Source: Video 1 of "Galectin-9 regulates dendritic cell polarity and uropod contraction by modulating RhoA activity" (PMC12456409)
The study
The authors deplete galectin-9, a sugar-binding protein, from human dendritic cells derived from blood monocytes, in some cases add recombinant galectin-9 back, and examine how the cells migrate and change shape.

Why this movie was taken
It is the control in a set of three (control, galectin-9 knockdown, knockdown plus recombinant galectin-9) used to compare the shape of migrating cells. The cell is called wild type, which in this paper means transfected with a non-targeting siRNA. It is embedded in a 3D collagen gel with no chemokine gradient mentioned. Single panel, greyscale; no fluorescent marker is stated, and the frames look like transmitted light, although the caption says spinning disk confocal. 10x air objective, 37°C, 5% CO2. The caption gives 2 min between images (the general methods say 4–5 min); 18 frames, no printed clock. No scale bar is visible in the frames shown.

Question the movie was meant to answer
How do the shape and position of a control dendritic cell, including its front and rear, change over time in a collagen gel?

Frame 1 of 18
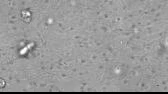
A human monocyte-derived dendritic cell sits in a mesh of collagen fibres, which it must squeeze through to travel. From other work, dendritic cells in such gels move in an amoeboid way: Arp2/3-driven actin polymerisation pushes protrusions into gaps at the front, while RhoA and myosin II contract the cortex at the rear, pulling the trailing body along and helping the nucleus through narrow pores. Integrin grip is largely dispensable in this setting. Galectin-9 crosslinks sugars on membrane proteins and could influence how surface receptors are coupled to this contractile cortex. This control cell still has its galectin-9, so it sets the baseline for how front and rear stay coordinated. With no chemokine gradient mentioned, any direction it takes would probably come from its own polarity and the local fibres.

The cell is already polarised in shape: it is elongated, with a bulky end joined through a slight constriction to a narrower extension. The bulky end probably holds the nucleus, and the extension could be either a leading protrusion or a tail not yet retracted; one still frame cannot tell which. A nearby cell is compact and more rounded, so not every cell in the gel is elongated at this moment.

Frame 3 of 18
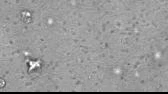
The dendritic cell has retracted its elongated shape, moved about one body length, and rebuilt itself as a branched cell, all in two imaging intervals (about 4 min by the caption). It first shortened into a compact body displaced toward the side of its former bulky end, which makes the narrow extension more likely a rear or abandoned arm than the leading front. It then changed course and spread several pointed arms at once. The neighbouring rounded cells stayed in place, so this is active migration rather than gel drift.

Probably myosin II contraction withdrew the old arm while actin polymerisation drove new protrusions into several gaps, letting the cell sample paths before one wins. In other work, leukocytes in 3D matrices choose routes this way. No single front is clear yet. A small bright body behind the cell may be its trailing rear, partly out of focus, since a similar spot stayed close as the cell moved, but debris or a separate fragment remains possible.

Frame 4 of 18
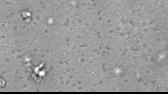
The dendritic cell is now moving with a clearer front and rear. Its body has advanced about half a body length, away from the small bright body behind it, and that body has followed by a similar distance while the rounded neighbours stayed in place. A thin strand now seems to join the two. This strengthens the idea that the bright body is the cell's own tail, being dragged or drawn in by rear contraction, probably driven by myosin II, and makes stationary debris unlikely. An attached fragment towed along remains possible.

At the front, the four-armed shape has given way to a forked one, with a thick lobe and a slimmer arm separated by a cleft. The long backward-slanting arm is no longer distinct. Probably actin-driven protrusions are still probing gaps on either side of collagen fibres, with cell contents flowing into the thicker lobe, but which branch will win is not yet clear.

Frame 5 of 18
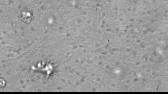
The dendritic cell has pulled its rear in and stretched along a new line of travel, so front and rear now work as one connected body. The separate bright body behind it is gone from its old place, and a narrow bright tip now ends the cell's trailing side, joined to the bulk by a continuous body. This fits a tail drawn forward and makes a towed fragment less likely, although the tip could also be a different part of the cell after a fast rearrangement between frames.

The bulk has advanced by well over half a body width while the rounded neighbours held their positions, and its course has turned away from the earlier slant. The fork has been replaced by a broad front carrying several short, pointed projections, with small lobes along one flank. Probably actin keeps testing gaps at the front while myosin II contraction empties the rear into it. Whether one fork arm became this front cannot be traced.

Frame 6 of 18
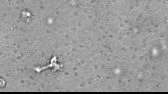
The dendritic cell is advancing at the front while its rear lags slightly, so its middle has been drawn into a thin stalk. The front has moved about a quarter of a cell length and the rear knob somewhat less, while the rounded neighbours stayed put. The stalk now plainly joins knob to front, strengthening the reading of the bright rear body as the cell's own tail. The knob has not yet emptied into the front, as the last note suggested; it looks like a uropod, the contractile rear of a migrating leukocyte. It may be held back by a narrow pore or residual adhesion, with myosin II probably pulling it along.

The flank lobes are gone, and the front has split again into a slim, bent arm on one side and a broader, lobed mass pointing ahead. Actin-driven probing is therefore now concentrated at the front, probably around fibres that divide it, and neither branch has yet won.

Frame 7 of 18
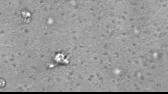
The dendritic cell has now brought its rear forward faster than its front, the reverse of the last interval. The rear knob advanced about half of the cell's former length, roughly one and a half times as far as the leading edge, so the cell shortened while its rounded neighbours stayed in place. The long stalk has shrunk to a short, faint neck, and the knob looks smaller. Together these suggest that myosin II contraction freed the rear from whatever held it and squeezed some of its contents forward, although a change in focus could also alter the knob's apparent size.

The slim arm and spread-out front have given way to a thick, rounded body with one blunt lobe ahead. Probably the body, perhaps with the nucleus, has gathered into a wider gap, while competing protrusions were withdrawn or absorbed. The lobe is a candidate new front. Stretching and then catching up at the rear fits an intact front–rear cycle in this control cell.

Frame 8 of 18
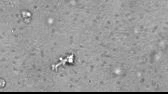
The dendritic cell has shifted most of its mass to the front and left a long, thin rear behind. The bulk moved forward by about its own width, while the leading edge and the rear end each advanced much less, so contents were redistributed within a cell that lengthened only modestly. The blunt lobe is no longer separate; the bulk now lies close to where it pointed, so the body probably flowed into or past it, perhaps carrying the nucleus.

The rounded rear knob has given way to a narrow stalk with a forked end. Myosin II contraction probably squeezed the knob's contents forward, leaving branches of the tail snagged around collagen fibres. This weakens the idea of a lasting uropod; the knob looks more like a temporary store of rear contents. A small round body beside the stalk could be a bleb or a short side arm seen end-on. At the front, a broad face with a pointed corner suggests that probing has resumed toward one side.

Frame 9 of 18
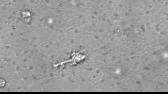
The dendritic cell is pushing its front ahead while its rear stays almost fixed, so it has stretched by roughly 30% in one interval. The leading edge advanced about two-fifths of the cell's former length and the bulk followed nearly as far, but the tail tip barely moved. This is the lagging-rear phase seen earlier, now more extreme: front protrusion and forward flow of the body are outpacing rear release, probably because the tail is still caught on fibres or lightly adhered.

The forked tail has become mainly one blunt tip with faint side spurs, so one branch was probably withdrawn, supporting a snag that is partly resolved. The round body beside the stalk is gone, which fits a short-lived bleb or side arm. The bulk has spread into a broad front with a thick leading lobe, a slim arm beside it and short projections on both flanks, suggesting that actin-driven probing has widened again, although a small focus change may make fine arms easier to see.

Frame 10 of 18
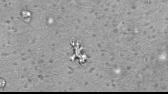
The dendritic cell has released its stretched rear and begun to spread sideways, while its former front has stalled. The long tail is gone: the rear has moved forward by about half the cell's previous length in one interval, and a short lobe remains near where the tail joined the body. The snag noted earlier therefore gave way, probably under myosin II contraction and stored tension, and the tail's contents were drawn into the body.

The leading lobe has hardly moved, so the rear's catch-up was not matched by front advance. Instead, a thick trunk with a forked tip extends roughly perpendicular to the previous path, from the flank that carried short projections. One of those projections was probably enlarged by actin polymerisation and inflow of cell contents, perhaps because fibres blocked the old front. With several arms now competing, the clear front–rear axis is lost, much as in the earlier branched stage, and a turn is possible but not yet settled.

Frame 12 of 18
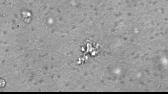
The dendritic cell has settled its competition between arms and repolarised, now with a broad front joined by a thin neck to a beaded tail. The winner was neither the old front nor the forked tip of the side trunk. A thick lobe with a faint, thin fringe first pushed out from the trunk's flank, where a short projection had been. The bulk then flowed after it while the leading edge slowed, and the forked tip was mostly withdrawn. This corrects the last note: the trunk was mainly a base for the new front, which points obliquely between the trunk and the earlier path.

The tail occupies almost the same place as the old leading lobe, so the former front was probably converted into a rear, with myosin II contraction replacing actin-driven protrusion there; the earlier rear lobe might also have contributed. The tail tip has barely moved, so the lagging-rear phase has begun again. Several blunt lobes ahead suggest that the new front is already probing.

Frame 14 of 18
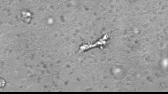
The dendritic cell has gone through another stretch-and-release cycle, this time around a bend. The front first carried the bulk forward while the rear stayed behind as a forked knob, slightly farther back than before, on a long, sharply kinked stalk. Then the knob was pulled up to about the level of the kink, roughly two-fifths of the cell's length in one interval, while the front kept advancing more slowly. The rear came to rest about one knob-width outside the bend, and the neighbouring stalk shifted to that side too. That does not fit a tail drawn taut around a fixed fibre on the inside of the bend. The kink may instead have been a temporary hold that gave way, or the rear may have moved through a neighbouring gap; myosin II contraction probably supplied the pull in either case.

The new front has therefore held its course, supporting the repolarisation described earlier. The straightened cell still has a thick rear with fine projections, so the knob's contents have not fully emptied forward. Ahead, the broad front has become a leading lobe with a short spur on one flank, probably renewed actin-driven probing. Faint lines beyond the front may be fibres strained by the cell, but this is uncertain.

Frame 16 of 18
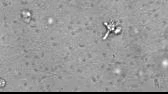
The dendritic cell has completed another stretch-and-release cycle, and its single front has become several competing arms. A broad front with many fine projections first opened beyond the leading lobe, veering off the previous course, while the rear knob moved up only slightly on a thin stalk. The rear then shot forward by more than half the cell's length, leaving a short, rod-like tail. Myosin II contraction probably emptied the knob through the stalk, as in the earlier cycles, and the neighbours' fixed positions again exclude gel drift.

The fan-like front probably reflects branched actin driving veil-like sheets, known from other dendritic cells, into many gaps at once. The flank spur was withdrawn. Now a slim arm points to one side of the body and a thick, rounded lobe has appeared on the other, with fine projections persisting between them. The lobe may be a new front receiving rear contents, but its link to the body is unclear, perhaps lying out of focus, and no arm has yet won.

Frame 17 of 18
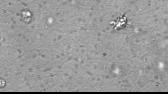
The dendritic cell has pulled its rod-like tail in and gathered its arms into one compact, ruffled body. The rear end moved forward by more than half of the cell's former length, but the leading edge advanced nearly as far and the cell shortened only slightly. This is therefore mainly an advance of the whole cell rather than another catch-up by the rear alone, with actin-driven protrusion and myosin II contraction probably acting together. The thick lobe is no longer separate, and the body now overlaps or borders its old place. This supports it having been part of the cell, although the cell's blunt trailing end could be either the former lobe or what is left of the tail.

The bulk has moved toward the region of fine projections, so neither the slim arm nor the lobe alone set the course. A short side knob may be the shortened slim arm; in other dendritic cells, protrusions that lose the competition are withdrawn by RhoA-driven contraction when their microtubules depolymerise (PMC7265309). Small spikes now surround much of the front and flank, suggesting that actin-driven probing continues in several directions. With no long tail or dominant front, the cell's polarity is weak again and its next direction is open.

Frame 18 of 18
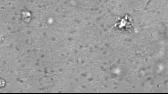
The dendritic cell has slowed and spread, replacing its ruffled, compact shape with a dense core surrounded by fine projections. The core moved only about a fifth of a cell width while the rounded neighbours stayed put, far less than in the preceding advance. The blunt trailing end has been drawn toward the core, and a short point remains on the side where the knob was, perhaps its remnant. Projections are most extensive ahead of the core and along the flank beside it, so actin is probably extending thin veils into several gaps before the bulk commits, although a small focus change could exaggerate this fringe.

The movie ends with the cell probing, without a long tail or a settled direction. Across the series, this control cell repeatedly stretched, released its rear and rebuilt its front, often turning as it did so. That supports effective front–rear coordination without one fixed polarity axis; galectin-9's role can be judged only against the knockdown and add-back cells.

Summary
This galectin-9-expressing dendritic cell travelled by repeating a cycle in which its front advanced, its body flowed forward, and its lagging rear then released. Actin polymerisation probably drove the branching front and myosin II contraction the rear, as known from other leukocytes in gels; neither was imaged here. By the caption's 2 min interval, the cell dropped its elongated shape and became branched by 4 min, then turned and rejoined its rear by 8 min. Its rear lagged at 10 min and caught up at 12 min. By 16 min it had stretched into a broad front with a long tail, which released by 18 min as a side trunk grew. A new front won by 22 min. Two more stretch-and-release cycles followed, the last release coming at 30 min; the compact cell then advanced as a whole to 32 min, and at 34 min it was spread and probing. It finished several body lengths from its start while rounded neighbours stayed in place, so gel drift cannot explain the travel. If the interval was really 4–5 min, these times at least double.

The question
The movie answers this clearly for one cell's shape and position, and partly for its front and rear. The control cell stays motile, alternating between elongated (frames 9, 13–15) and compact or many-armed (frames 3, 10, 17, 18). Its front repeatedly splits and regroups, while its rear lags (frames 6, 9, 13) and then catches up, often within one interval (frames 7, 10, 14, 16). Front and rear identity is inferred from movement and is uncertain in frames 1, 10 and 18. Fast changes between images and shifts in focus hide some transitions. In the paper's companion movies, the knockdown cell left its tail end in place for about eight intervals and stretched to roughly 3.5 times its compact length, against about twice for this cell, whose tail was held for only two or three intervals; the add-back cell also reached only about twice. This suggests slower rear release without galectin-9, and mouse dendritic cells lacking the RhoA activator Lfc are likewise elongated in collagen (PMC7265309). With one unlabelled cell per condition and no scale bar, it cannot establish speed, typical behaviour or cause.

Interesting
First, the cell's former front appears to become its tail (frames 10–12). Polarity may therefore be rebuilt locally, with contractility replacing protrusion. I am moderately confident, because the link spans few images. Faster imaging of F-actin and myosin II reporters would test it.

Second, overall direction outlasts the loss of a clear front: after frame 5 the cell's net displacement is about 90% of its path length despite local turns and branched stages. A lasting internal cue or aligned fibres could explain this. In other dendritic cells the centrosome follows a remarkably straight path while side protrusions explore (PMC7265309), which makes it a good candidate. The course itself is fairly certain, but the cause is a guess. Tracking many cells with labelled centrosomes and imaged collagen, in random and aligned gels, would separate the two.

Third, two rounded neighbours stay put throughout, whereas a blurred body at the far margin of the field shifts and changes shape, and may be another motile cell out of focus. Motility may therefore vary within the control population; the still cells could be less mature, trapped or dying. Their immobility is clear, but the cause is unknown. Viability dyes, maturation markers and longer tracking in several focal planes would help.

